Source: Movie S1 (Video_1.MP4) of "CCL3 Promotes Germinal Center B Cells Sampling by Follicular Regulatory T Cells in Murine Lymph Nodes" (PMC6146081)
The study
The authors ask whether the chemokine CCL3, made by germinal centre (GC) B cells, affects how follicular T cells meet and regulate these B cells after immunization.

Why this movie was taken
It tests an imaging strategy for follicular regulatory T (Tfr) cells. Foxp3-DTR mice received tdTomato+ Foxp3-EGFP regulatory T cells, and diphtheria toxin transiently removed the host's own. They then received HyHEL10 B cells (CFP), OTII helper T cells (GFP) and unlabelled cells of both kinds, and were immunized with DEL-OVA. Cyan: GC B cells; green: follicular helper T (Tfh) cells; red: Tfr cells. Lines are cell tracks, green for Tfh and purple for Tfr. Single 3D view of a 110 µm z-stack containing a GC in an explanted inguinal lymph node, 8 days after immunization. Stacks were taken every 20 s; the clock (hh:mm:ss) runs to 00:24:40. Axes in µm; each imaged plane spans 435 × 435 µm.

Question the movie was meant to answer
Where are Tfr cells and how do they move relative to the GC B cells and Tfh cells?

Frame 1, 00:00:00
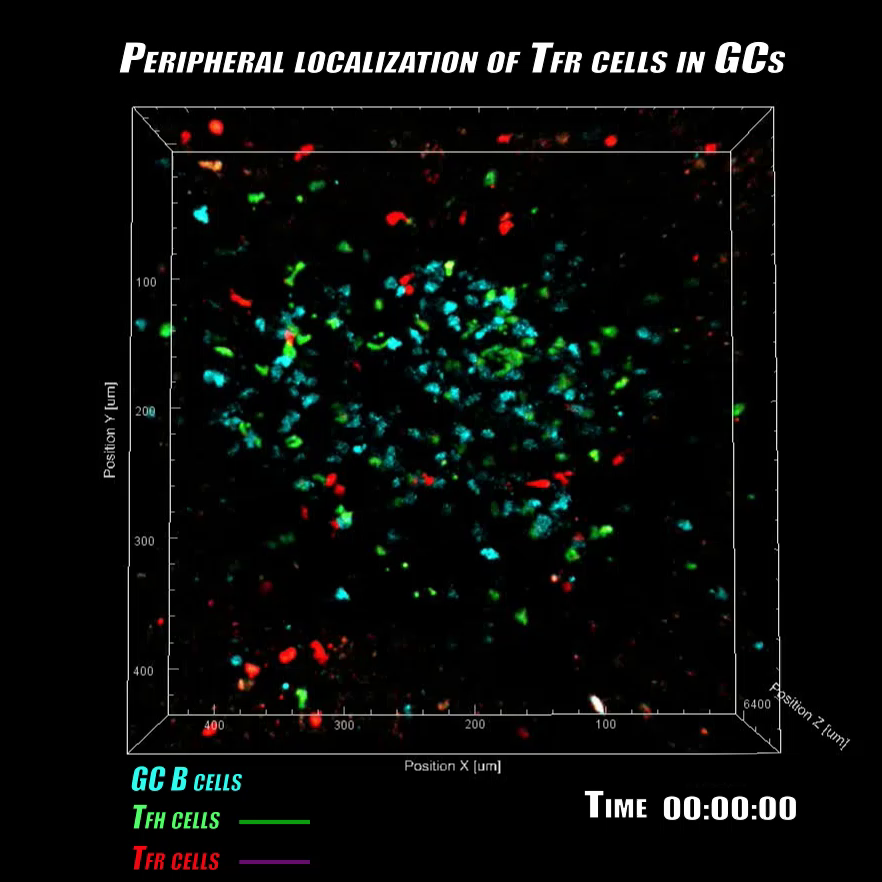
This is a germinal centre (GC), where activated B cells proliferate, mutate their antibody genes and compete for T-cell help. HyHEL10 B cells capture DEL-OVA through their lysozyme-specific receptor and can present OVA peptide to OTII Tfh cells, which in other work return survival and selection signals through CD40L and IL-21. Foxp3+ Tfr cells restrain this exchange, so their access to B and Tfh cells matters. CCL3 from GC B cells could be a short-range cue that brings them into contact; this movie first asks where Tfr cells are and how they migrate.

At day 8 the GC is established: CFP+ B cells form a dense cluster roughly 300 µm across, with Tfh cells interspersed throughout. The dark gaps are probably packed with unlabelled cells. Tfr cells are far scarcer. Most tdTomato+ cells near the GC lie along its margins, some beside B or Tfh cells, and few overlie its core. Those farther out may be other regulatory T cells, since location helps define Tfr identity here. Elongated Tfr and Tfh cells suggest crawling, but one frame cannot show it. The GFP+ ring within the cluster, about 30 µm across, is too wide for one T cell, so it is more likely several neighbouring Tfh cells. Because depth is collapsed, apparent contacts remain provisional.

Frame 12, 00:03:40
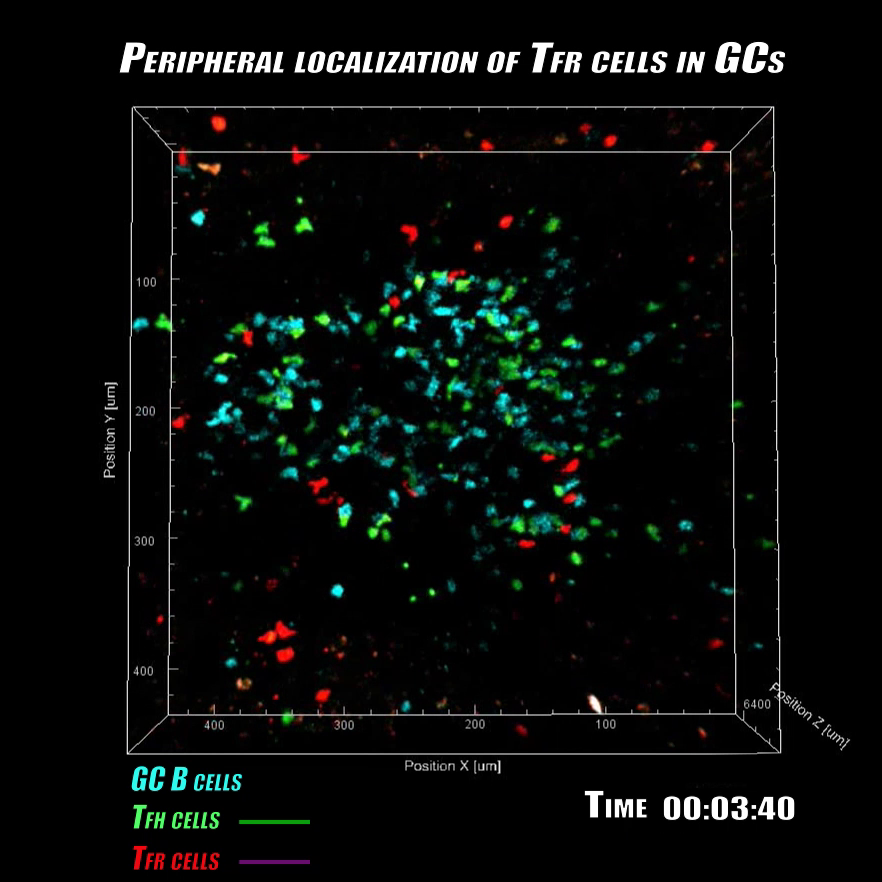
The Tfr cells are mostly working the edge of the GC, but one also crawls through its interior. Two that began side by side on one border separate: one crawls along the edge of the CFP+ cluster, covering roughly 35–40 µm in 3 min 40 s (about 10 µm/min net), while its partner shifts less. Another skirts the flank and briefly overlaps a B cell. A third, which overlapped Tfh cells at the start, lingers near them for about three minutes and is then lost from view, possibly by changing depth. Inside the main cluster, a dim tdTomato+ cell runs about 40 µm among B and Tfh cells in 3 min (roughly 13 µm/min), so the core is accessible even if few Tfr cells use it.

B and Tfh cells also rearrange, yet the cluster keeps its outline, so cells are moving within a stable compartment. CXCL13 sensed through CXCR5 is known to hold these cells in follicles. In other mice, CXCR5 also helps Tfr cells reach the GC but is not essential (PMC6988108), so what keeps most at the border is open. The GFP+ ring breaks into separate cell-sized patches within about a minute, as expected of several neighbouring Tfh cells.

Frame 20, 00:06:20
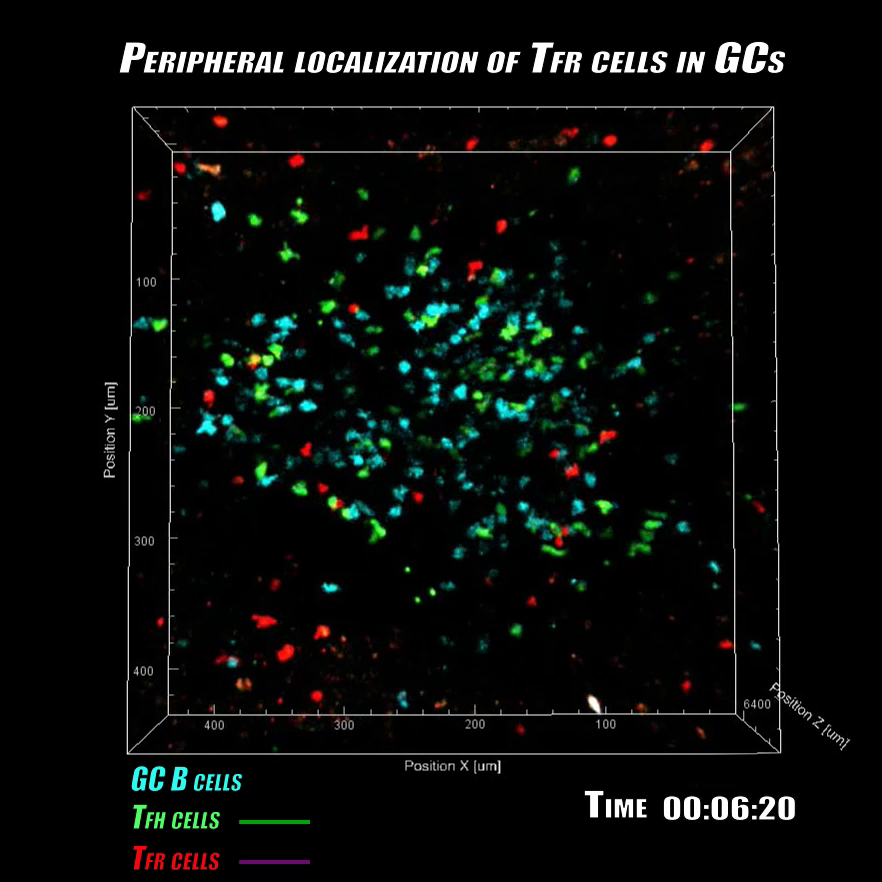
The Tfr cells keep crawling around the GC border, and some now sit beside Tfh cells there. On one margin a Tfr cell moves steadily along the edge of the CFP+ cluster, about 30 µm in 2 min 40 s (roughly 12 µm/min net), and another approaches the outermost B cells from outside. In the smaller lobe, a Tfr cell advances more slowly, about 7 µm/min, and ends among several Tfh cells, having been next to them for about a minute. This could be a brief regulatory encounter, but no change in either cell's function is visible. The mixed tdTomato–GFP signal is not proof of contact, because Tfr cells also carry Foxp3-EGFP and depth is collapsed.

No bright Tfr cell crosses the core, although Tfh and B cells shuffle through it; the dim Tfr cell inside stays within about 5 µm until about 5 min, then fades, probably by changing depth. Tfr cells are therefore motile enough to enter and sometimes do, so their mostly peripheral position probably reflects guidance or retention rather than immobility. Whether CCL3 contributes cannot be judged here.

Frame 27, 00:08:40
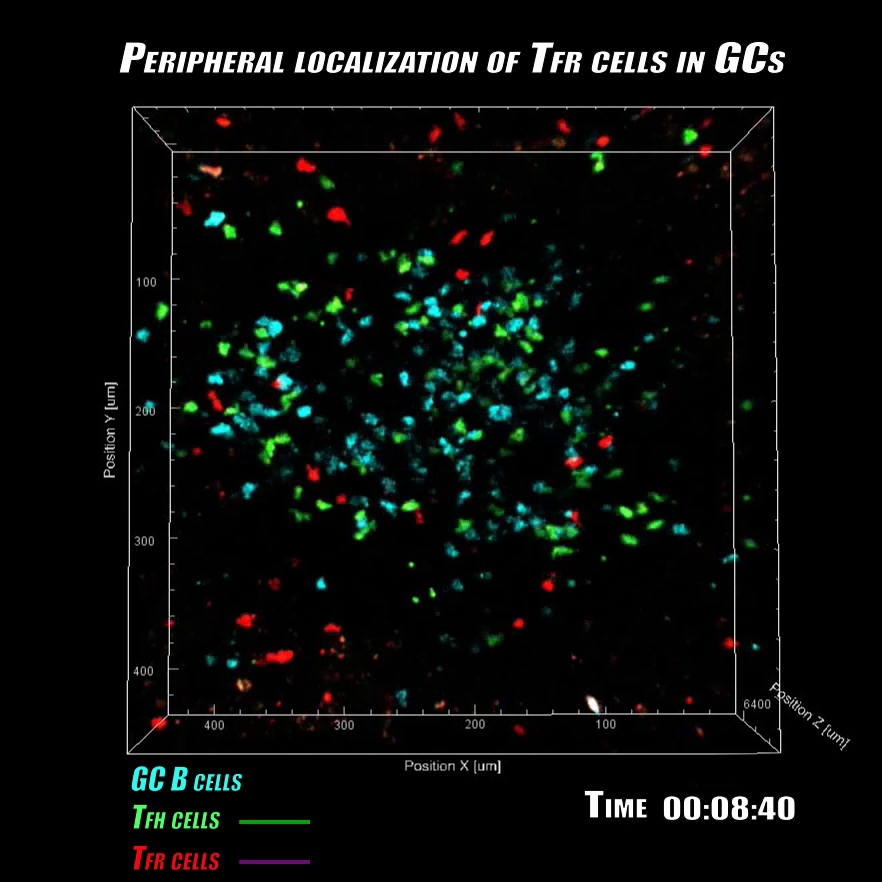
The Tfr cells are making short, sequential visits along the GC border, meeting both kinds of partner they could regulate. In the smaller lobe, the Tfr cell that had settled among Tfh cells leaves them, stretches as it crawls and ends beside CFP+ B cells, about 20–25 µm away in 2 min 20 s (roughly 10 µm/min). Such serial encounters could let one scarce Tfr cell act on Tfh and B cells in turn, but overlap in this projection cannot prove synapses or suppression.

On another border, tdTomato+ signal that began as one body resolves into two. One part stays at the edge while a thinner part moves into the outer B cells. These are more likely two overlapping cells separating than a division. Elsewhere, two Tfr cells converge until they can no longer be told apart. On the lower border, another leaves B and Tfh cells and crawls about 35 µm out of the GC (roughly 16 µm/min), so the rim loses cells as well as holding them.

The outer rim is therefore open in both directions, yet no Tfr cell is seen crossing the core. That favours peripheral guidance or retention over a sharp physical barrier, though CCL3's role remains untested.

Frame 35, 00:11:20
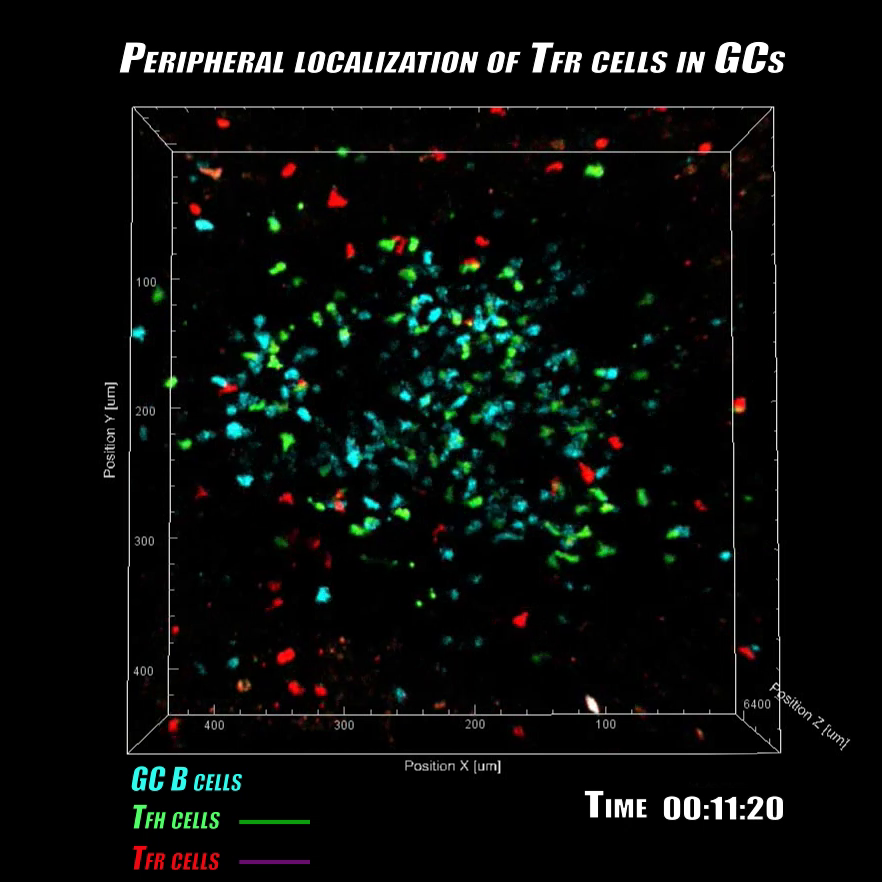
The Tfr cells alternate between running along the GC border and pausing beside possible partners. On one border, a Tfr cell crawls about 40–45 µm along the edge in 2 min 40 s (roughly 16 µm/min) and ends beside Tfh cells. Two Tfr cells that began near it shift only about 5–12 µm, one overlapping a Tfh cell by the end. Because both behaviours occur side by side, local cues or contacts probably set the pace, rather than a general loss of motility in the explant.

In the smaller lobe, a Tfr cell moves about 15 µm in the first minute, then stays near Tfh and B cells for over 1.5 min. That pause fits a brief encounter, though signalling is not visible. Another stretches into a rod, then turns toward a B cell.

Entry remains shallow: the tdTomato+ signal among the outer B cells advances only about 10–15 µm and persists as a small spot, perhaps a cell moving out of depth. Another Tfr cell crawls outward, so the border exchanges cells with its surroundings.

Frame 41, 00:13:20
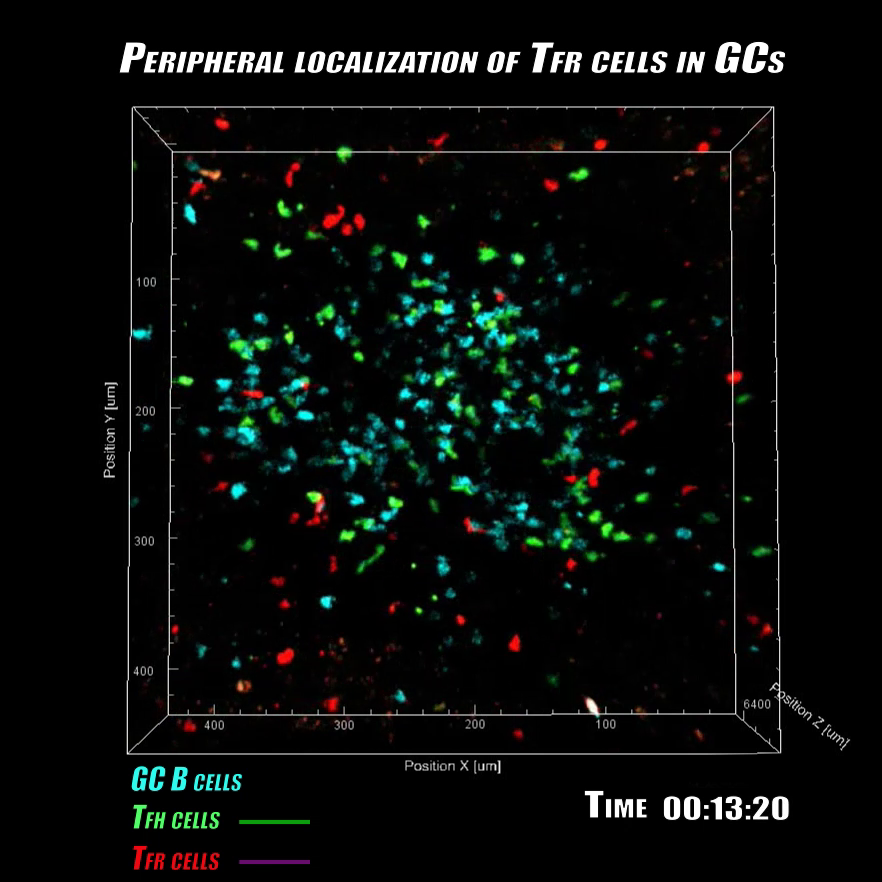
The Tfr cells keep sampling the GC edge: some probe inward, some leave, and some hold beside partners. A Tfr cell that overlapped a Tfh cell on one border moves off, stretches and enters the outer B-cell layer, covering 30–35 µm in 2 min (about 16 µm/min) before almost stopping in the last 20 s. The earlier small tdTomato+ spot in this layer has faded, probably through a change in depth. From the same border, another Tfr cell leaves nearby Tfh cells and joins two others just outside the GC. These opposite moves suggest individual responses to local cues, not a uniform pull inward.

In the smaller lobe, the Tfr cell beside Tfh and B cells shifts under 10 µm, extending its pause beyond 3 min. That suggests adhesion, though a synapse or suppression cannot be seen. On the opposite border, another Tfr cell crawls about 25 µm along the rim and ends beside B cells. The core still shows no sustained Tfr crossing.

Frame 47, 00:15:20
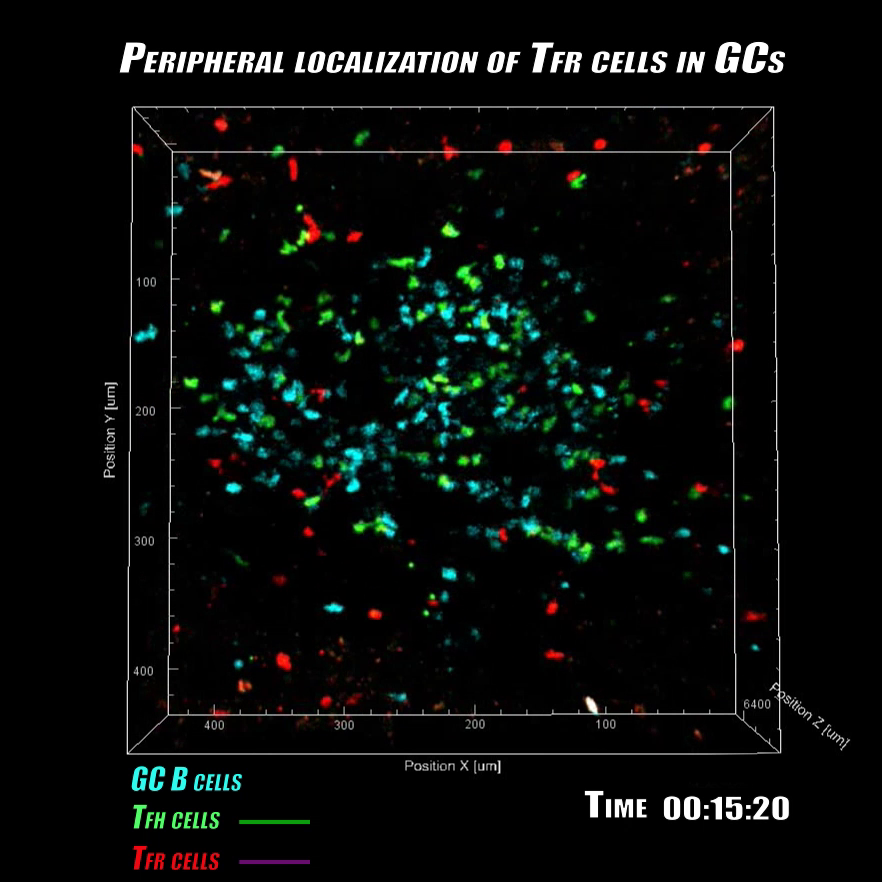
The Tfr cells still work at the GC edge, mixing slow, contact-like phases with faster departures. The one that entered the outer B-cell layer stays overlapped with CFP+ B cells for over a minute, then fades without visibly moving deeper, probably by changing depth. On the opposite border, another slides about 20–25 µm along the outer B cells in 2 min (roughly 11 µm/min), while a cell outside that rim crawls 30–35 µm away from the GC.

Just outside another margin, the three gathered Tfr cells split up: one stays, while the rest shift about 20 µm and end beside Tfh cells. Near the smaller lobe, a Tfr cell that overlapped a Tfh cell for about a minute separates and ends close to B cells, another possible change of partner. Two others remain among Tfh cells on the far border.

Only a faint tdTomato+ spot appears in the core late on. Occasional deep entry is possible, but no crossing is visible.

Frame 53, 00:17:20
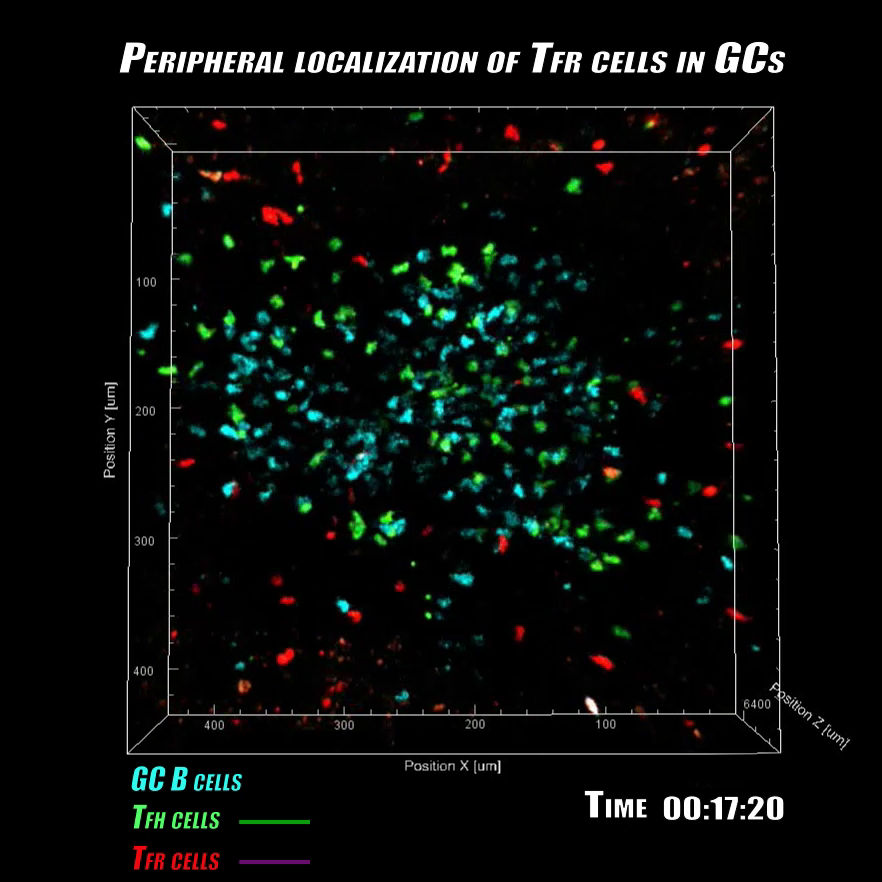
Tfr cells still concentrate at the GC border, but some now sit deeper among B cells. In the notch between the lobes, one works its way into a dense CFP+ patch, covering about 25–30 µm in 2 min. It advances mostly in the first 80 s, then nearly stops as a small mixed tdTomato–CFP spot. Slowing beside B cells would suit antigen-independent or cognate contact, but depth overlap or an exit in z could look similar. In the smaller lobe, another Tfr cell shifts only about 10 µm before vanishing, probably in depth. The core's faint tdTomato+ spot also persists, with under 10 µm net shift. Exclusion is therefore incomplete.

Outside, two Tfr cells overlap a Tfh cell for under a minute, then move together 25–30 µm away from it and the GC. A nearby Tfr cell instead crawls about 20 µm toward the GC, again suggesting individual guidance. On the far flank, one leaves its neighbours and runs about 35 µm outward (roughly 17 µm/min), the fastest move near the GC in these two minutes.

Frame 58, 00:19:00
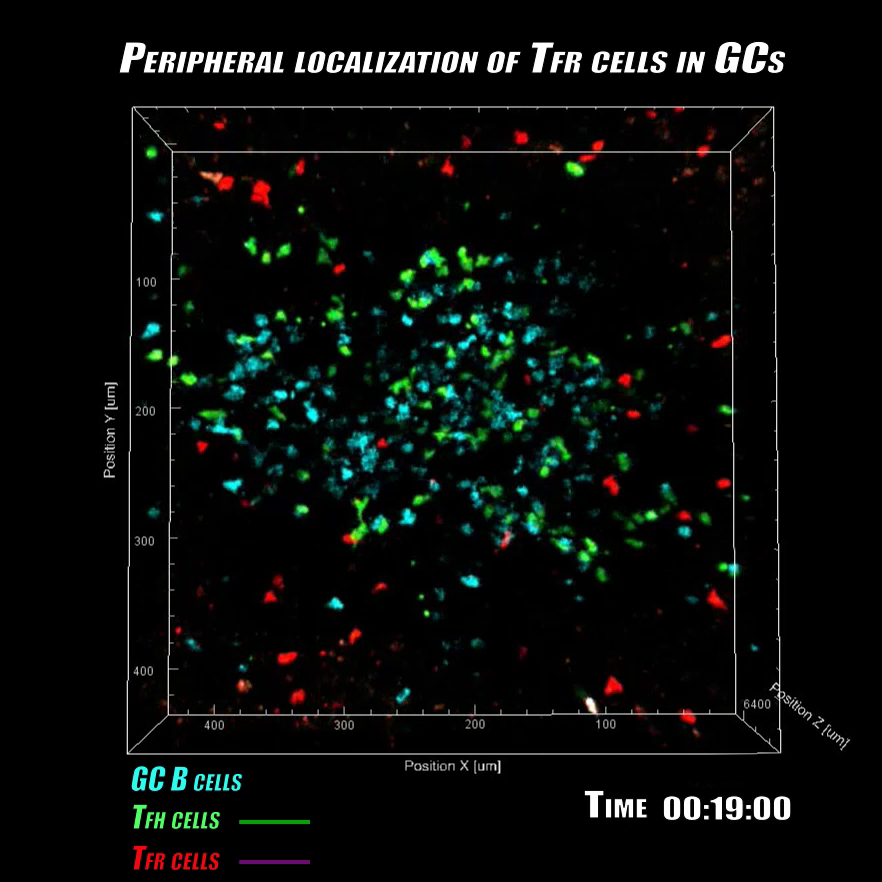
The Tfr cells are moving between B-cell-rich and Tfh-rich niches, with most still at the GC margin. In the notch between the lobes, the one overlapping the dense CFP+ patch hardly moves for about 40 s, then speeds up and emerges at the patch edge as a clear tdTomato+ cell, about 15–20 µm away. Its reappearance makes loss in depth less likely and fits a pause of roughly a minute or two followed by release, though a synapse cannot be seen.

Along the lower border, another Tfr cell crawls about 15 µm (roughly 9 µm/min) and ends beside clustered Tfh cells, while a neighbour overlapping B cells shifts under 10 µm. Such different behaviour nearby again suggests local contacts set the pace.

On the far flank, one tdTomato+ body resolves into two about 20 µm apart, more likely overlapping cells separating than a division. In the core, only faint tdTomato+ signal persists, with no crossing.

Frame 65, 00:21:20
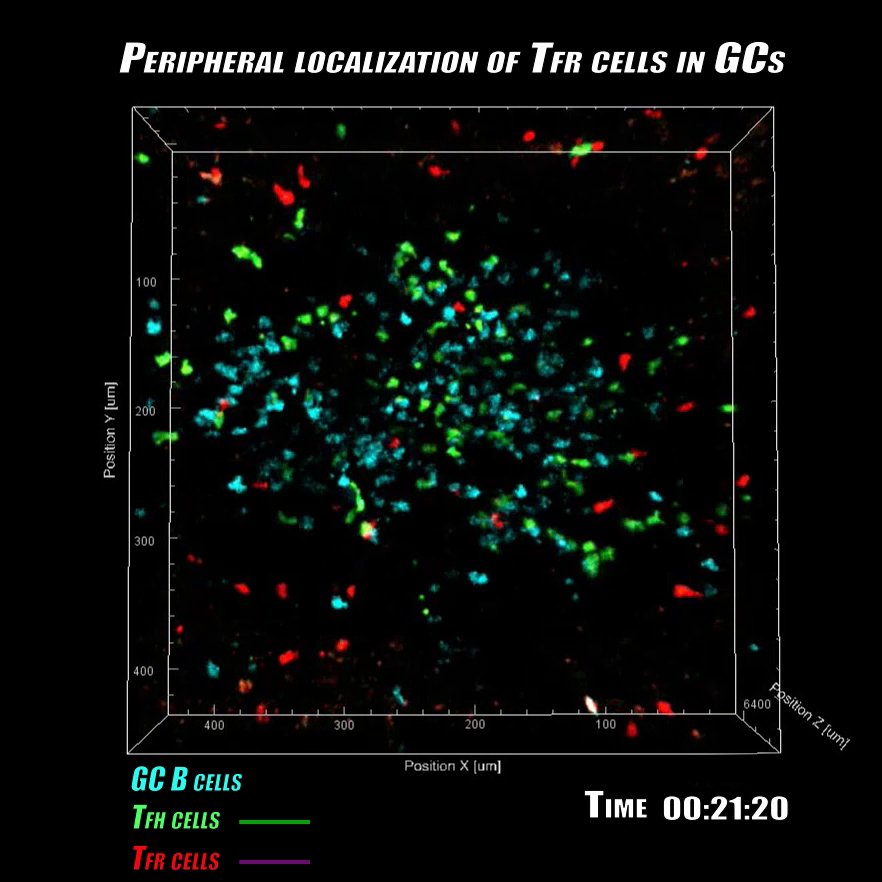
The Tfr cells are still mainly at the GC border, but three now approach or enter it from outside. On the flank of the smaller lobe, one crawls about 35 µm in 2 min 20 s (roughly 15 µm/min), passes Tfh cells and ends among CFP+ B cells. Above this lobe, another advances steadily toward the GC, about 25 µm (11 µm/min), and ends near border Tfh cells. On the far flank, the fastest comes in about 45 µm (19 µm/min) to border Tfh cells, while another runs about 40 µm outward past it. Such two-way traffic could refill the rim as Tfr cells leave; a chemokine gradient is possible, but none is visible, and opposite moves on one flank argue against a single shared pull.

Others stay with possible partners. Beside the dense CFP+ patch, a Tfr cell stretches and shifts only about 10 µm. On the lower border, another stays by an elongated Tfh cell for about 2 min and ends overlapping it, which fits adhesion, though suppression cannot be seen.

A brighter tdTomato+ spot appears among B cells inside the main cluster in the last 20–40 s, with no visible path from the rim. It probably rose from another depth, so Tfr cells may occasionally occupy the interior.

